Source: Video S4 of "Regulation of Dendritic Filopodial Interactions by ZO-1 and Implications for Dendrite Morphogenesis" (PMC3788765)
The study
The authors culture hippocampal neurons from embryonic day 18 rats on poly-L-lysine and examine the behaviour of dendritic filopodia (fine protrusions on dendrites). They test what the actin-binding scaffold protein ZO-1 does in them by overexpressing it or knocking it down with siRNA.

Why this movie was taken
It is the control for the ZO-1 knockdown movie (Video S5). The neuron received a negative control siRNA and an EGFP vector. EGFP, shown in white on black, fills the cell and reports its shape; it does not mark ZO-1, adhesion sites, or dendrites versus axon. Single panel, no labels. Images were captured every 30 min from 5 to 6 days in vitro on a spinning-disc incubator microscope with a 20x lens; the file has 59 frames, with no printed clock. Scale is not given.

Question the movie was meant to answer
In a control neuron, how do the main processes, their branches and their filopodia behave over this period, and how are they arranged around the cell body, as a baseline for comparison with a ZO-1 knockdown neuron?

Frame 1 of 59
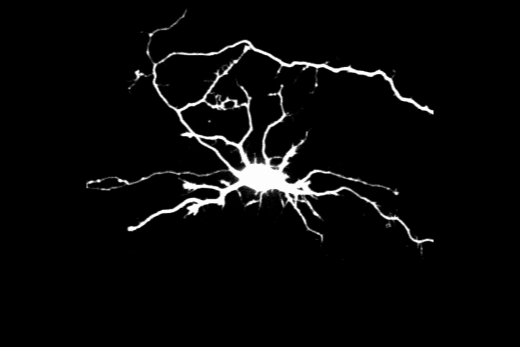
A young hippocampal neuron is still building its arbor, and at 5 days in vitro it is already multipolar, with processes leaving the saturated, EGFP-filled cell body in several directions. From other work, microtubules support the shafts, while actin drives growth cones at the tips and filopodia along the sides. Filopodia extend and retract within minutes. Most are lost, but some are stabilised, probably by adhesion to the substrate or a neighbour, and can become branches. ZO-1 binds actin and may link it to such adhesions. This control siRNA cell should show the normal balance of growth, retraction and stabilisation; frames 30 min apart will reveal lasting changes but miss most single filopodial cycles.

The arbor is uneven now. Long processes run out on both flanks, and others branch and cross on one face of the soma, where a long neurite runs out of the field. It thickens away from the soma instead of tapering like a dendrite, so it could be the axon, or its outer part could belong to another cell whose neurite meets this one; EGFP cannot tell. The opposite face carries mainly short, fine protrusions and a few thin neurites. Several short processes end in broad, ragged tips, probably growth cones, and fine filopodia line some shafts. Small closed loops suggest sister branches touching or crossing, though fusion cannot be judged here.

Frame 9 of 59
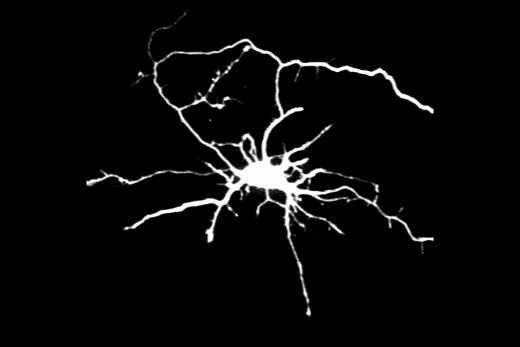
Over these four hours the neuron renews its near-soma neurites while keeping its main shafts, and it begins to fill the face that was nearly bare. There, a neurite with broad, ragged growth cones roughly doubles its length in about an hour, becomes long and thin, then pauses. Such a burst fits actin exploration followed by microtubule advance, though EGFP shows neither.

On the opposite face, two branched neurites thin and lose their outer parts. Near one of them a thicker process with a growth cone then pushes out for about 2 h until it appears to meet the long neurite, and in the last half hour a thick side arm forks from it. The process may be the old neurite refilling or new growth along its path. The contact is probably adhesive; fusion cannot be judged.

The earlier loops mostly open, supporting transient contact between sister branches. Fine protrusions around the soma turn over between frames, and a few lengthen into branches. The long neurite and the thick flank shaft persist, so growth and loss are concentrated in younger processes.

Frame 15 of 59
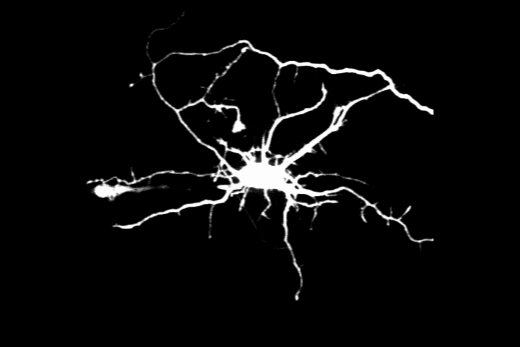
The neuron now turns one thin, near-soma neurite into a major process. A ragged, growth cone-like swelling leaves the soma along it and reaches the tip within about an hour; the neurite then advances and touches the long neurite by the end. This resembles the actin waves that in hippocampal neurons travel from soma to tip, widening the shaft behind them (PMC4805541), though EGFP shows only volume. A second swelling now sits partway along the shaft.

Next to it, the link from a thick process to the long neurite thins while its sister branch lengthens, probably reflecting competition for cytoplasm and transport. The beaded branch still contacts the long neurite, so that contact has lasted for hours, and its other arm has built a broad growth cone turned toward the soma.

On the once-bare face, a flank side branch extends and then shrinks. The long, thin neurite that grew there earlier pulls back, broadens its tip and re-extends within about an hour, then ends slightly shorter. Near-soma protrusions keep turning over. The blurred body arriving at one flank may be another EGFP-expressing cell.

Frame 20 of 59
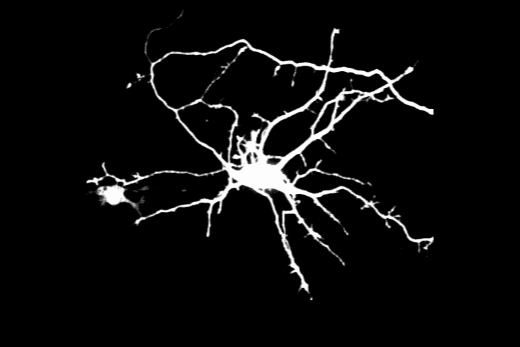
The neuron keeps building up its major processes, and contact with the long neurite does not stop them. Two thick processes cross it and grow on, one after about an hour near the crossing, so those contacts are permissive or temporary. The thin link beside the middle process disappears, which fits its earlier thinning.

On the once-bare face, a ragged swelling appears near the soma and reaches the neurite's tip in about 1.5 h, leaving a thicker shaft with a growth cone, again like an actin wave. A second root from the soma joins this neurite, leaving the old one as an angular side link; probably a new process is growing along the old. A thin sister branch also thickens and lengthens.

Another swelling on a thick shaft gives rise to side branches, some lasting. Meanwhile, many crossing protrusions on one flank are lost, and the flank shaft there extends, then retracts. The branch whose growth cone faced the soma has reached the soma's edge and stays there.

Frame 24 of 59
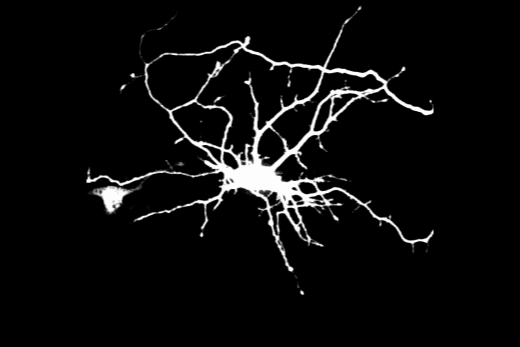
The neuron now moves growth back to the base of its thick processes and to one flank of the soma. The tuft of protrusions beside the middle process gives way to a straight branch that lengthens for about 1.5 h, then levels off, forking that process near its root. It probably draws on the tuft or on a short side branch already there. Meanwhile the same process's older arm keeps extending beyond the long neurite. The beaded branch, held at the long neurite for hours, pushes a blunt tip past it as a swelling appears behind, so that contact was a pause rather than a stop.

On the flank with many neurites, a swelling near the soma is followed by a burst of thin, crossing branches. On the once-bare face, the neurite that a swelling had just enlarged loses its growth cone and thins distally, and its sister shortens. A swelling's arrival therefore does not secure lasting growth, which fits cultures in which actin waves did not boost outgrowth (PMC5741660).

Thin bridges between neighbouring thick processes form and are replaced within 30 min frames, while a near-soma protrusion lengthens until it reaches the long neurite.

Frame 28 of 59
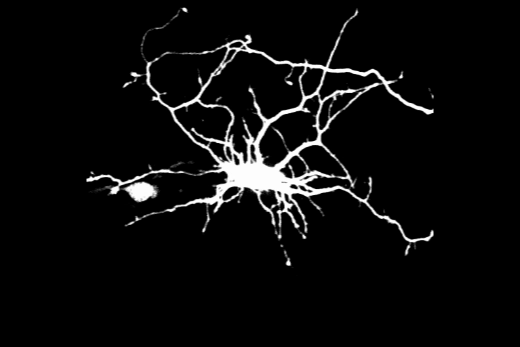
The neuron lengthens a small side protrusion into a branch. At the fork of one thick process, the protrusion extends over about 2 h until it reaches the flank neurites. The fork point shifts toward it while the older arms thin, consistent with cytoplasm redistributing, perhaps with tension.

The middle process thickens beyond its base and sends a side branch to the long neurite, while its recent straight branch shortens slightly. On the beaded branch, the swelling moves outward and a ragged growth cone appears; a second strand then meets the long neurite, so an arriving swelling can create a new tip. Near the soma, a process lying against a neighbouring neurite separates and ends freely, showing contact without fusion.

On the once-bare face, the neurite enlarged hours ago loses its outer tip and turns into thin beads, giving up about a third of its reach, so this face starts to empty again away from the soma; the flank's crossing branches become fewer.

The second cell moves toward the neuron, first extending a leading process, then rounding up. It is probably migrating; EGFP cannot show whether it is preparing to divide.

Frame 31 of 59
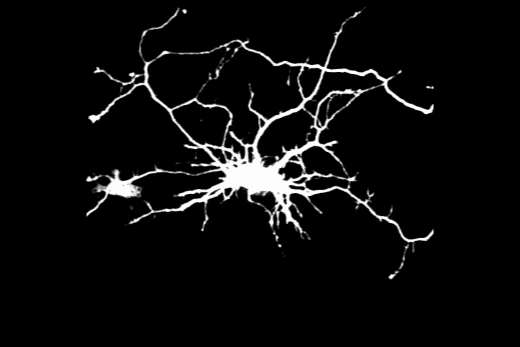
The neuron shifts outgrowth to the outer shaft of the process carrying the beaded branch. One small side protrusion lengthens within an hour; below it another emerges, gains a swollen tip, then becomes a long, thicker branch with a growth cone. Its parent shaft bends slightly at the base, consistent with tension. The beaded branch thins to faint beads, so its second strand's contact did not keep it filled. Competition for cytoplasm could link this thinning to the new branches, but the frames show only coincidence.

The middle process thickens into its crossing arm while the broad link to its thick neighbour narrows and separates, leaving a thin bridge. A ragged swelling near that neighbour's root reaches its fork within about 30 min, like earlier waves. On the far flank, a stub elongates steadily into a branch.

On the once-bare face, the beaded neurite goes on withdrawing while a ragged swelling fills a shorter neighbour at its base.

The second cell elongates and moves back outward, arguing against sustained attraction to the neuron; no division is visible.

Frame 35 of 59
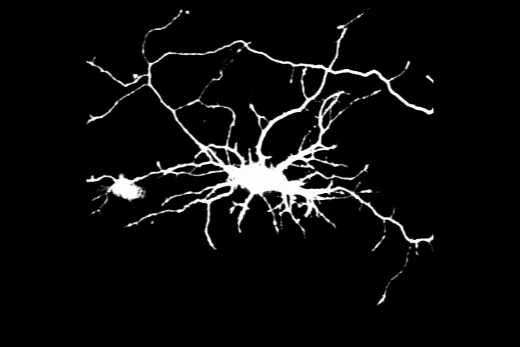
The neuron starts a new primary neurite on the once-bare face, while several links on the opposite face fail. A short, forked protrusion leaves the soma directly and becomes a thick, branched process within about 1 h, so outgrowth still begins at the cell body as well as on existing shafts. EGFP cannot show it, but the thickness suggests microtubules and cytoplasm have entered. Beside it, the face's older long neurite has shrunk to a short, fading remnant, so the newcomer replaces reach that was lost.

The far-flank branch gains little length for about 1.5 h, then lengthens sharply in the last half hour, and a new sister branch appears near it. The thin side branch of the opposite flank shaft also extends in that step. This stepwise growth fits pauses between bursts of advance.

The branch that had reached the flank neurites from the fork withdraws within an hour, leaving shorter, changing protrusions. The same process's distal arm also leaves the long neurite, and its thin bridge to the middle process disappears, so none of these contacts secured a branch. The second cell stays put and becomes more compact.

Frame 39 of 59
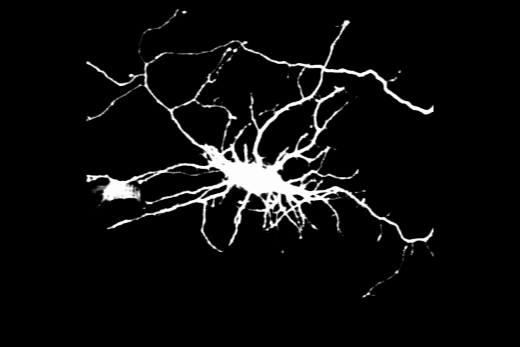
The neuron crowds new, thin protrusions around one side of the once-bare face while refilling a branch that had nearly faded. Over the first 1.5 h the tuft there becomes a lattice of crossing strands, probably repeated actin-driven outgrowth with transient contacts. The new primary neurite beside it lengthens and survives; a strand linking it to the tuft at 1 h ends freely half an hour later.

On the opposite face, the beaded branch thickens again at its base, and two strands with swollen tips now stop just short of the long neurite. Thinning is therefore reversible.

The forked thick process merges its looping strands into one thicker arm, which extends for about an hour, then partly withdraws. The far-flank branch turns its tip, stops gaining length and thins, while two opposite flank neurites extend.

In the last half hour, a ragged swelling appears at the root of the process bearing the beaded branch, and the arched neurite there disappears. This could be another wave starting.

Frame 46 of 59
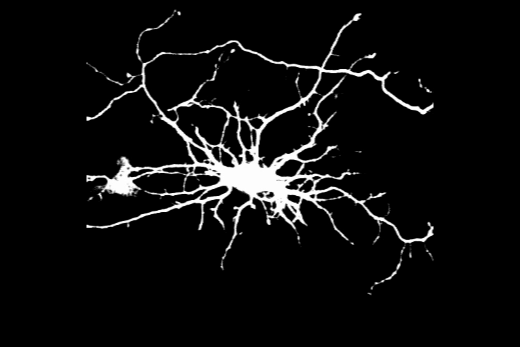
The neuron consolidates near its soma, pruning the tuft and spacing out new neurites around the cell body. On the once-bare face, the crossing lattice collapses over about 2.5 h into a compact clump, while a few strands, notably one toward the flank, lengthen into separate branches. This fits selective stabilisation of exploratory protrusions. The new primary neurite there grows until about 2.5 h, then thins and shortens slightly. On the flank nearest the second cell, the main shaft grows out of the field.

Opposite, the swelling at the beaded branch's root gives way within an hour to several thin neurites. No swelling clearly reaches the tip, which weakens the wave suggestion. A short stub beside the middle process becomes a long neurite with a ragged growth cone, links with its neighbours, then projects past them; fusion cannot be judged.

The forked process sends one arm across the long neurite to a new growth cone while its sister shortens. The beaded strands fade again, and the middle process's link to the long neurite detaches. The second cell rounds, then spreads again.

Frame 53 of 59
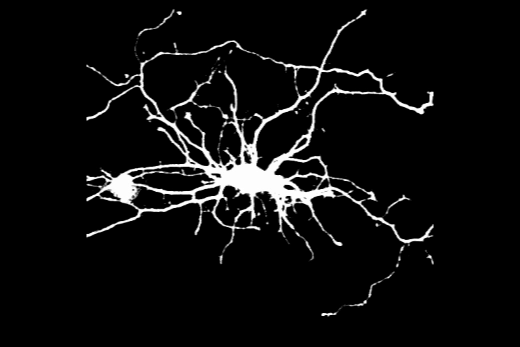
The neuron swaps one branch for another on its forked thick process. Within about 2.5 h the arm that had crossed the long neurite withdraws, while a side growth cone turns alongside the long neurite and meets it farther out, so crossing did not secure the arm. The long neurite meanwhile thins along its middle but stays thick beyond that new contact. Competition for cytoplasm could do this; so could an outer part fed by a cell beyond the field.

The neurite beside the middle process lengthens sharply over about 1.5 h, then stalls and thins just short of the long neurite. The far-flank branch resumes growth even while its shaft is thin and beaded, so thinning does not mean the tip has stopped.

On the once-bare face the clump clears and a short neurite curves across the new primary neurite. A ragged tangle then spreads from the soma along the neighbouring flank neurites, leaving a thicker proximal shaft, again like an actin wave.

The second cell's processes meet the opposite flank shaft, which kinks toward that cell. Adhesion under tension would explain this, though a new side branch could contribute.

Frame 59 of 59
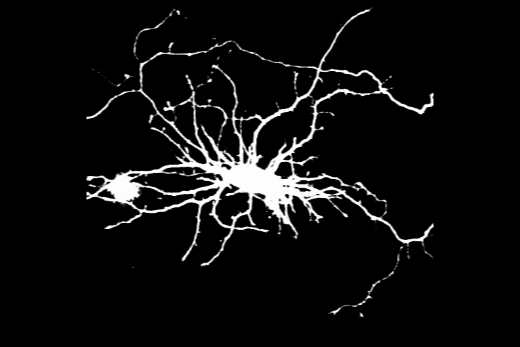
The neuron ends the movie still trading growth for loss, now also on established processes. The flank shaft kinked beside the second cell loses part of its outer length: it still reaches the field edge after about 1 h, then thins and draws back over the last 2 h, yet the kink and contact remain, so that contact, if adhesive, does not secure the shaft beyond it. A side branch nearer the soma holds its length, then extends sharply within half an hour. The long neurite's middle goes on thinning.

Beside the beaded branch, a neurite with a growth cone reaches it in about 1 h, pauses, then crosses, while the beaded strand beyond fades again. One link from a thick process to the long neurite ends freely.

On the once-bare face, a ragged swelling spreads from the soma as nearby long neurites shorten, perhaps drawing back their cytoplasm.

As a baseline, this control keeps most main shafts, renews thin branches through transient contacts, and now has neurites around nearly the whole soma, although farther out the once-bare face is still largely empty. Most single filopodial cycles remain unresolved.

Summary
A young hippocampal neuron builds its arbor by repeated trial: the soma and shafts put out thin protrusions, most disappear, and a few thicken into branches. From other work, actin drives this exploration and microtubules stabilise the survivors; EGFP shows only shape.

At 0 h this control neuron is multipolar, with one face nearly bare. By 4 h it renews young neurites and sends one long neurite out on that face. From 4 to 9.5 h ragged swellings travel outward, and thin neurites become thick processes that cross the long neurite opposite. From 9.5 to 17 h growth shifts among process bases, outer shafts and the soma, while several links fail and the once-bare face's long neurite withdraws to a remnant. A new primary neurite starts there by about 17 h, and by 19 h a tuft of crossing strands crowds that face; it is pruned by about 22.5 h as separate neurites lengthen. From 22.5 to 29 h branches still exchange growth for loss, and a flank shaft withdraws part of its outer length. Most of the original main shafts nevertheless persist.

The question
The movie answers this partly. The control neuron keeps most main processes, remodels its side branches over hours, and packs more neurites around the soma: counted on a ring near the cell body, they rise from about 11 to 18, and the widest empty sector narrows from about 100° to 50°. Farther out the arbor does not become even. A long neurite bridges the bare face only from about 3 to 11 h (frame 20), and at frame 59 a sector of about 150° is again empty at that distance; neurites now on that face are partly replacements. Contacts and crossings are mostly temporary.

Filopodial behaviour is poorly answered: fine protrusions turn over between frames, but 30 min sampling misses most cycles. Controls also differ: the neuron in Video S2 (empty vector) has fewer, steadier processes, and their number near the soma does not rise. Dendrites are not identified, and any ZO-1 effect needs Video S5 and more neurons.

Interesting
1. Ragged swellings leave the soma and reach tips or forks within about 0.5–1.5 h (frames 9–20, 28–31). They could be actin waves, which widen neurites and bring growth bursts in one study (PMC4805541) but did not boost outgrowth in another (PMC5741660). Here both outcomes appear: one neurite became a major process, another soon lost its growth cone and withdrew. I am moderately confident of travel, less of mechanism. Test: image F-actin and a volume marker every minute, then inhibit Arp2/3.

2. Sister neurites meet, pause, then often cross or separate. Contact may be weakly adhesive, with little strong self-repulsion. I am confident of the crossings, unsure whether membranes touch. Test: label membranes, image in three dimensions, and perturb cadherins or gamma-protocadherins.

3. Thinning is reversible: the beaded branch fades and refills (frames 31–39), and the far-flank branch grows while thin. The long neurite's middle, in contrast, thins from about 14 h to roughly a third of its early signal, while its outer part loses only about a fifth and the processes crossing or meeting it persist. Competition for cytoplasm or tubulin, as in models of neurite outgrowth (PMC3911915), could explain this. Because the long neurite thickens away from the soma, its outer part may instead belong to another cell. Confidence is low to moderate, because apparent width depends on brightness. Test: trace the neurite beyond the field, then cut one branch by laser and measure its neighbours with a calibrated volume marker and labelled microtubules.

